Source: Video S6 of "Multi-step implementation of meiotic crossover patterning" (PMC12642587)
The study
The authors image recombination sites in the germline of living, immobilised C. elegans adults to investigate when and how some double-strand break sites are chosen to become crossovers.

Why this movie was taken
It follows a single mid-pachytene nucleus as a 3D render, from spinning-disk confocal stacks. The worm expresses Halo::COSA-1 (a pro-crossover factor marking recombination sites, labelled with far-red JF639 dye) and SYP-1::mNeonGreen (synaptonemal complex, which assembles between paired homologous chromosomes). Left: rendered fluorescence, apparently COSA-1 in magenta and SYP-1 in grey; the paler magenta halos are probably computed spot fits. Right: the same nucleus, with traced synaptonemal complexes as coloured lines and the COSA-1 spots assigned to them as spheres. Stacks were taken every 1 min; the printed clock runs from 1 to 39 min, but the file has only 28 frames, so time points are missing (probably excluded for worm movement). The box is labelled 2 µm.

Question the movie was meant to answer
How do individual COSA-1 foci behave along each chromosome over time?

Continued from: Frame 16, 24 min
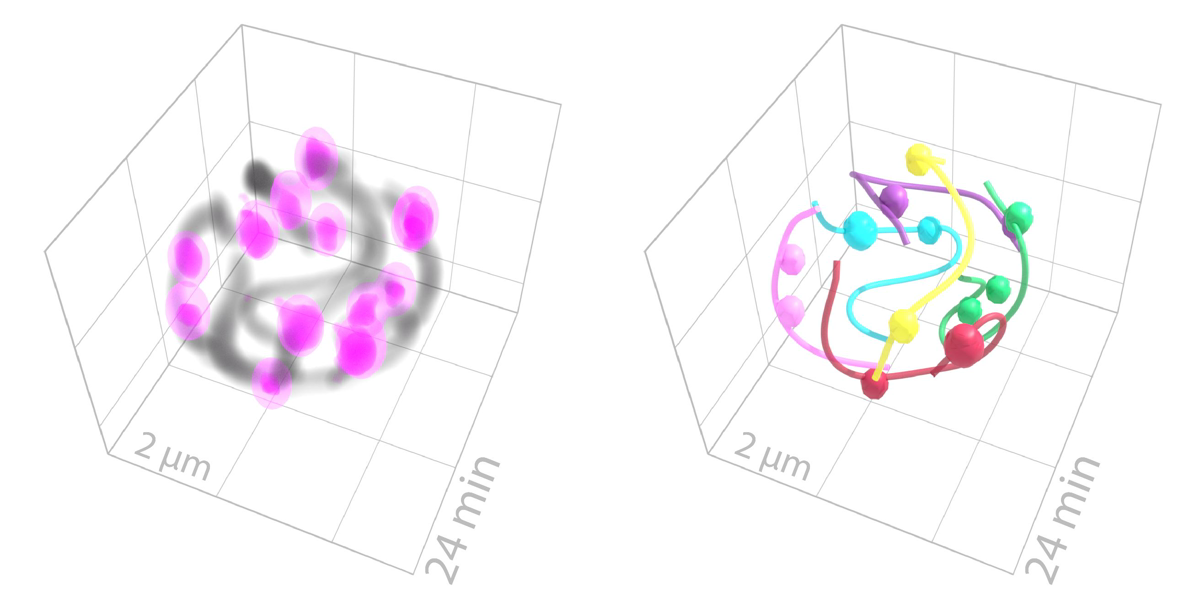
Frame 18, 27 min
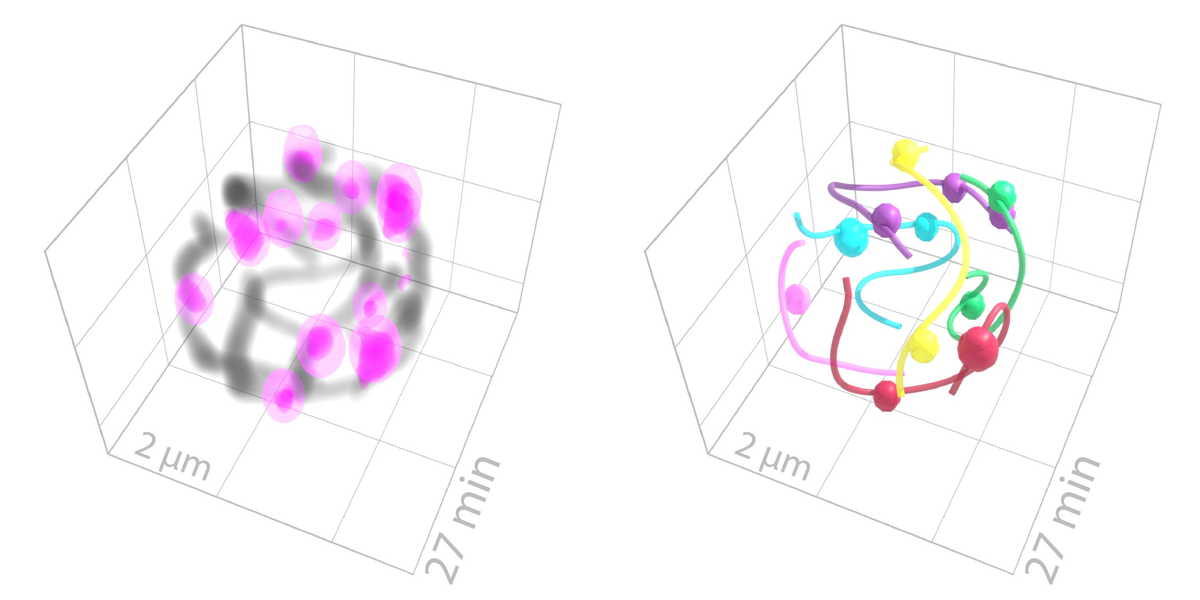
The nucleus drops to about 12 assigned COSA-1 foci, its lowest count so far, yet weak sites are still gaining and losing protein. The pink SC is down to one assigned focus for the first time. Its lower site looked dimmer at 25 min and is empty by 27 min, while the remaining focus keeps the upper site's distance from the SC end, favouring unloading over sliding or merging. The inner green cluster also falls from two foci to one, with small, unassigned patches nearby.

Against this trend, the purple SC gains a site: a speck between its two foci at 25 min is an assigned focus by 27 min, as expected if COSA-1 accumulates in place. The cyan bend site refilled at 25 min and is bare again now, so its loss at 24 min was another brief gap.

The strong red and lower yellow foci persist. This sustained low count could be early thinning, but pink's single focus is not yet evidence of a final crossover choice.

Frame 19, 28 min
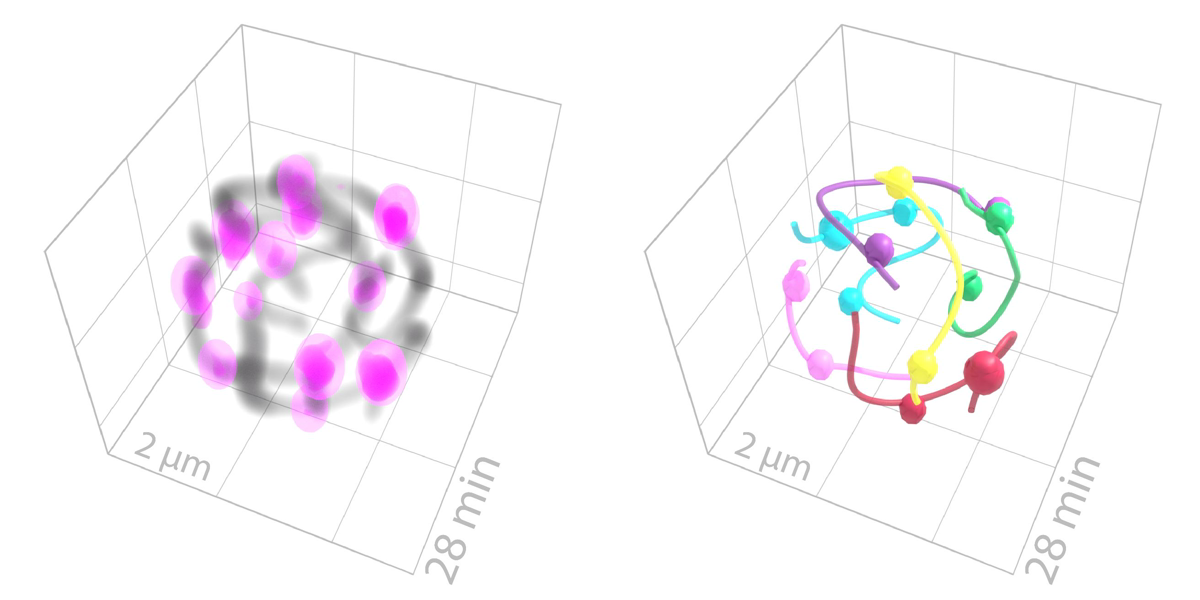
Weak sites reload COSA-1 again, so the low count at 27 min was not a settled choice, and pink's single focus lasted only briefly. The pink SC regains a small focus on its lower arm, which was bare a minute ago. Its upper focus stays near the same end, so COSA-1 recruitment fits better than sliding or splitting. That upper signal now has an unassigned lobe trailing along the SC, possibly a close second site.

The cyan bend site also refills weakly, although it lies next to the red SC's end in this view, making its assignment less secure. The purple SC loses the site it had just gained, leaving a tiny speck in about the same place. The red bend focus looks weaker too, though the yellow SC crosses close by.

Strong red persists and lower yellow looks larger, consistent with more stable loading at strong sites. With about 13 foci, one or more on every SC and at least two on each, thinning remains incomplete.

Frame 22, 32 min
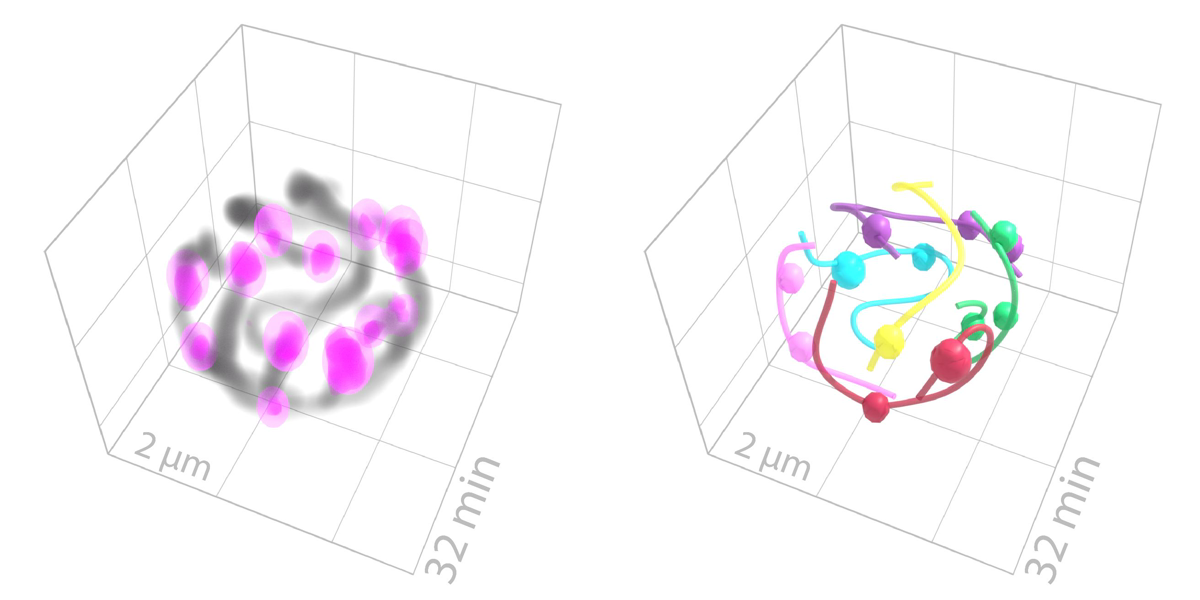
The yellow-traced SC loses COSA-1 from the site at its upper end and, for the first time in these notes, keeps a single assigned focus. The site is dimmer at 29 min, and at 31 and 32 min the SC end is bare while the lower focus stays strong. Nothing appears between them, so unloading in place fits better than sliding or merging. This is what selection in favour of the lower site would look like, but weak sites have refilled after similar gaps.

Other sites recover. The purple site that shrank to a speck at 28 min is a small patch at 29 min and an assigned focus from 31 min; beside the inner green focus, another patch grows into a focus by 32 min. The cyan bend site is empty at 29 min, weakly refilled at 31 and a speck at 32.

Strong red persists, and the total stays at 12 to 13. Steady numbers thus conceal exchange among sites, and perhaps the first lasting choice.

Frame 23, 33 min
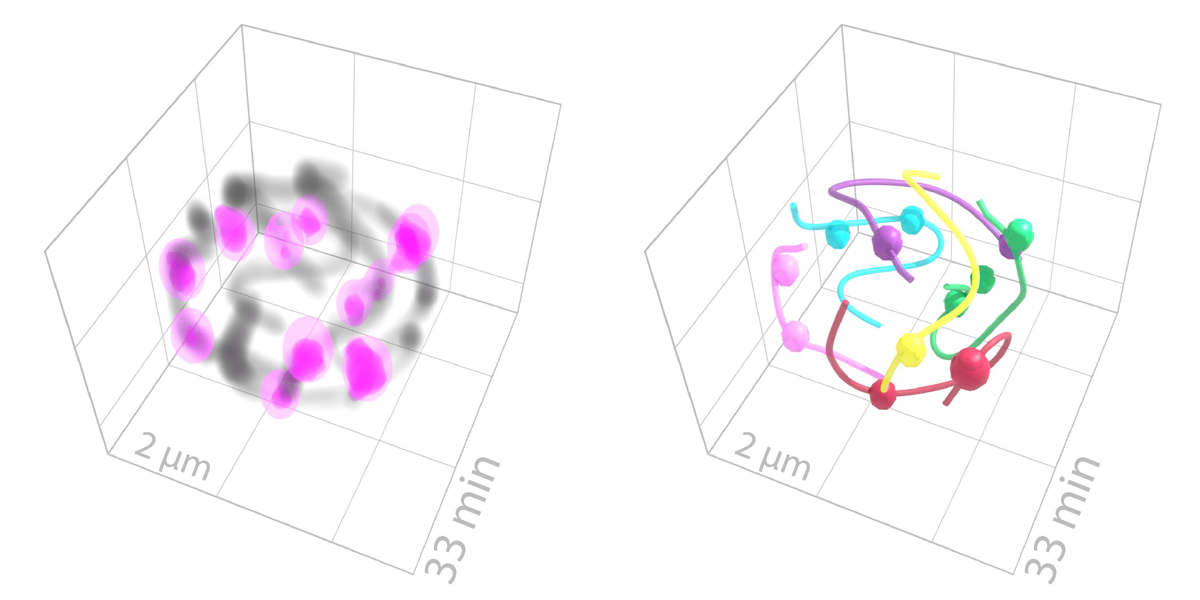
The purple-traced SC loses COSA-1 from the middle site that had only recently refilled, bringing the total to 12, the low count seen at 27 min. That stretch of SC is now bare, leaving one focus on the lower arm and one near the far end. Unloading is the simplest reading, but the end focus overlaps the outer green signal, so a short slide or merger there cannot be excluded. The lower-arm focus has also dimmed to small specks, as has the lower pink core, so neither is securely retained.

Yellow's upper end stays bare while its lower focus remains strong, extending the possible choice there by another minute. Strong red persists too. The two cyan foci and the inner green pair each shift together with little change in spacing, which fits movement of the SCs carrying their sites. Most SCs still hold two foci and green three, so selection remains incomplete.

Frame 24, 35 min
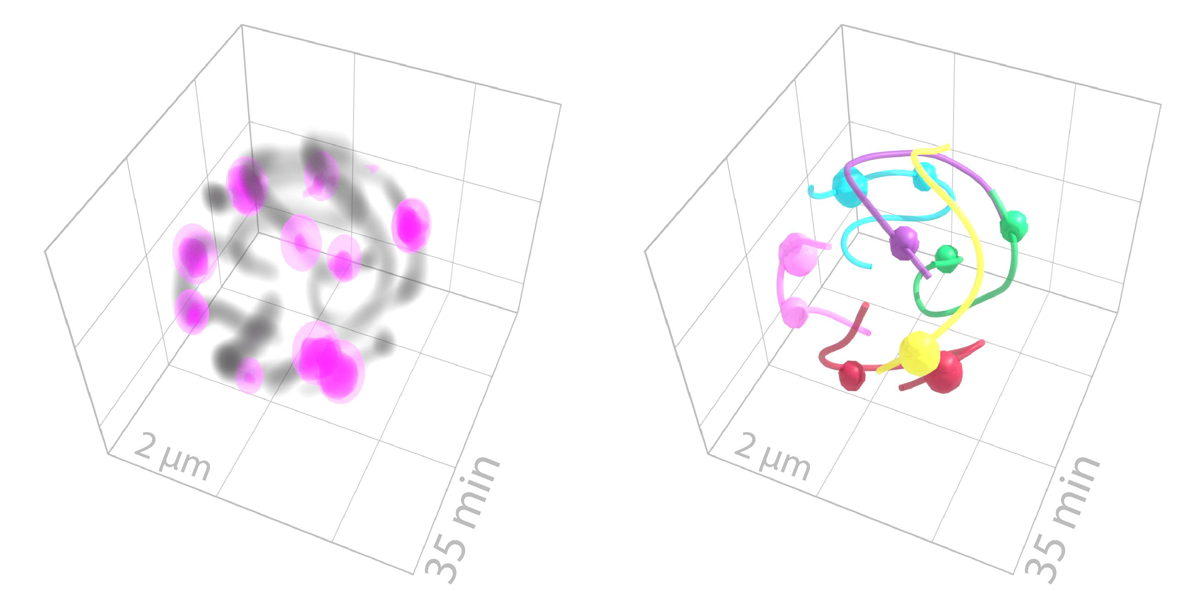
The nucleus falls to about 10 assigned COSA-1 foci, its lowest count so far, and no SC now carries more than two. The purple SC drops to a single focus for the first time: the lobe beside the outer green focus has gone, leaving one compact signal there. Unloading is likely, though a purple site hidden within that signal remains possible. The inner green cluster falls from two foci to one, by loss of its weaker member or by overlap; the missing minute prevents a choice.

Yellow still keeps only its strong lower focus, and strong red persists while its bend site shrinks to a speck. That contrast fits COSA-1 being retained at some sites as others weaken. Purple's survivor has only a tiny core, however, so being the last focus does not show it has been selected. The lower pink core has recovered, so its dimming at 33 min was brief. Thinning now looks more convincing, but remains reversible and incomplete.

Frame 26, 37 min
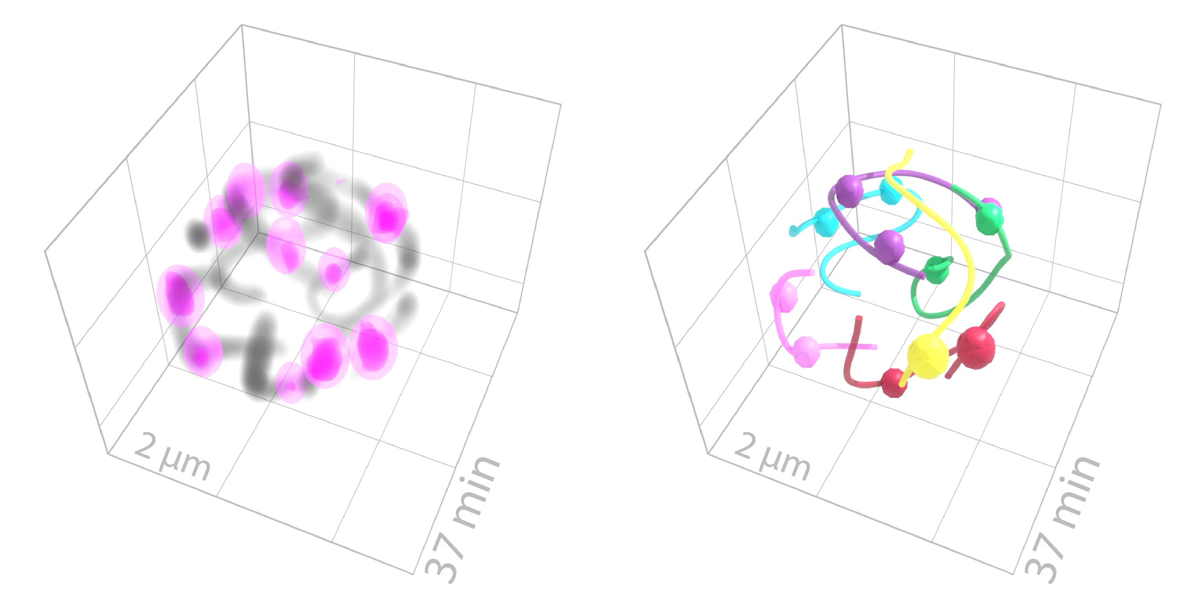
The purple-traced SC climbs from one assigned COSA-1 focus to two at 36 min and three at 37 min, bringing the nucleus back to about 12, so the thinning at 35 min was not lasting. One returning focus lies almost hidden behind outer green, whose signal broadens into lobes at 36 min. The purple site may therefore have been concealed at 35 min, weakening my unloading explanation. Another appears at purple's fold, roughly where a focus came and went until 20 min and where the SC was bare from 22 to 33 min. The same weak site may thus have reloaded after a long gap. However, the signal near the cyan SC's end separates in two here, and the larger cyan focus at 35 min may have included both. Purple's lower-arm core nearly vanishes at 36 min, then enlarges in place, better evidence for reloading.

Yellow keeps its single strong focus, with its upper end still bare. Strong red now swings clear of it, and each has a large core, confirming two well-loaded sites. Red's bend site survives weakly. COSA-1 thus remains stable at strong sites while weaker sites fluctuate, and selection is still incomplete.

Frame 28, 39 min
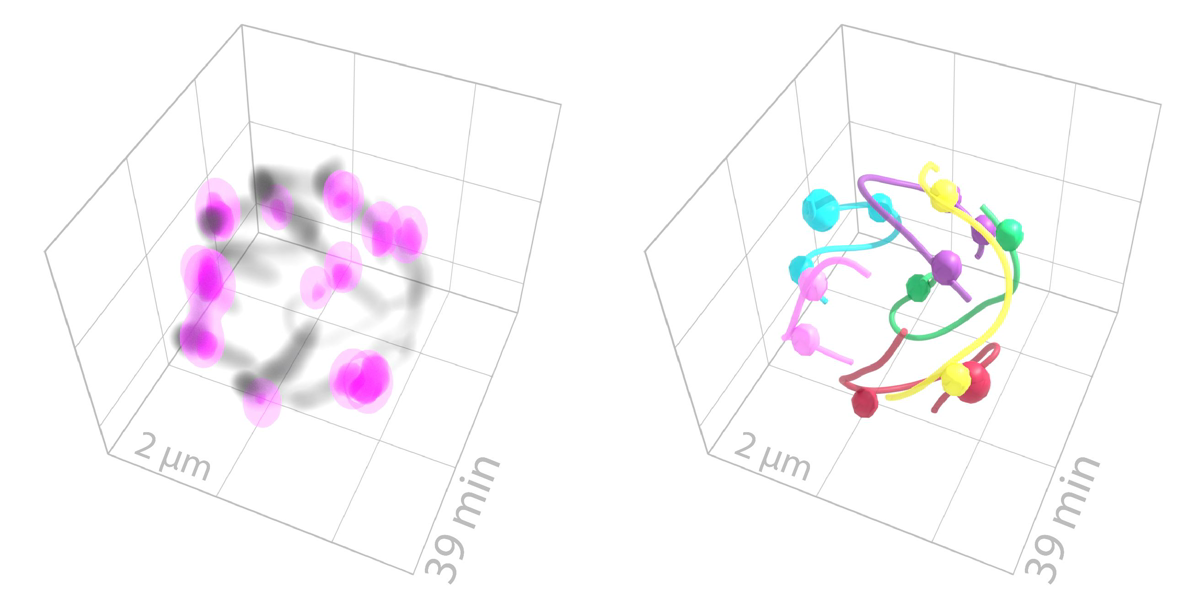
COSA-1 reappears at 39 min where the yellow- and purple-traced SCs cross, near yellow's upper end, which had stayed bare from 31 through 38 min. Two overlapping fits share one compact core, and one is assigned to each SC, the purple one almost hidden behind the yellow. Yellow's old site may have reloaded after a long gap. Equally, the signal may belong to purple's far arm, roughly where that SC held a middle focus at 27, 31 and 32 min. The possible choice on yellow is therefore in doubt, though not clearly undone. Purple's fold loses its focus in the same minute, another short occupancy there.

Yellow's lower focus shrinks by 38 min and then overlaps strong red, so even well-loaded sites fluctuate. The purple site beside outer green now resolves as its own core, supporting concealment rather than unloading at 35 min. Cyan gains a third focus, but it overlaps upper pink and is uncertain.

The movie ends with about 14 assigned foci, two or three on every continuous SC, against 15 at the start and 17 at its fullest. Weak sites repeatedly lose and regain COSA-1 roughly in place, with no clear sliding or merging. Repair intermediates probably outlast these gaps, and final crossover selection lies beyond this window.

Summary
In mid-pachytene, the synaptonemal complex (SC) holds each of the six homologous chromosome pairs together while double-strand breaks are repaired. COSA-1 loads onto some repair sites, and by late pachytene about six foci remain, one per pair (PMC9428702). This nucleus had not reached that state. Assigned foci numbered 13 to 17 through 20 min and 10 to 14 from 22 min on, averaging about 16 in the first 10 min and 12 to 13 after 22 min. Slow thinning therefore underlies the minute-to-minute swings, though fading dye may add to it. All six SCs stayed continuous and carried their foci along as they bent and turned.

Every SC kept at least one focus in every frame. Strong red, lower yellow and the outer green site were assigned throughout, although their apparent size varied. Weaker sites repeatedly lost and regained COSA-1, including red's bend, the fold of the purple SC and a cyan bend. Red's bend then stayed assigned from 19 to 39 min. Yellow's upper region was bare from 31 to 38 min; the focus there at 39 min shares its signal with the purple SC crossing behind. Repair intermediates probably outlast such gaps, but they are not labelled here.

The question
Largely answered for focus behaviour. Individual COSA-1 foci behave unequally: some persist throughout, while many blink, fading and reappearing at roughly the same place along their SC within one to several minutes. Purple's fold (lost at 3 min, back at 4; empty 11–16 min, filled at 17, lost at 18, back at 19) and red's bend (15–19 min) show this best, with support from pink's lower site (27–28 min). I saw no clear sliding or merging, but missing minutes and crowding could hide short movements.

The movie does not show how crossovers are chosen. Reductions to one focus on pink (27 min) and purple (35 min) did not last, and purple's was probably partly concealment. Yellow's single focus (31–38 min) is the longest such state, and its ending is uncertain. Every SC ends with at least two assigned foci.

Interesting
1. Sites may remember their position. COSA-1's return after gaps suggests that an intermediate, or undetected COSA-1, remains. Confidence is moderate for red's bend and purple's fold and low for yellow. In the same study's two-colour render of another nucleus, some spots show what is apparently MSH-5, which marks repair intermediates, with little or no COSA-1. Following MSH-5 through a COSA-1 gap at one traced site would test the idea directly.

2. The decline falls mainly on weak sites. Total rendered COSA-1 core area drops by more than half, while the strong red and yellow cores show no comparable steady fall. That fits selective loss, but weak foci near the detection limit would also vanish first if the dye bleached, and the companion field movie shows modest dimming in mid-pachytene nuclei. The shared dip and recovery on different SCs (18–19 min) could likewise be detection. A constant Halo-tagged reference and neighbouring nuclei would separate these.

3. The two strongest persistent sites, lower yellow and strong red, lie near SC ends and stay close together for much of the movie (10, 22 and 39 min), separating somewhat at 32 min. Nearby sites might share local COSA-1, or this may be chance plus blur. The proximity is fairly clear, but its meaning is very uncertain. Measuring 3D distances and focus intensities across many nuclei, against randomised positions, would test it; photobleaching one focus could reveal exchange.

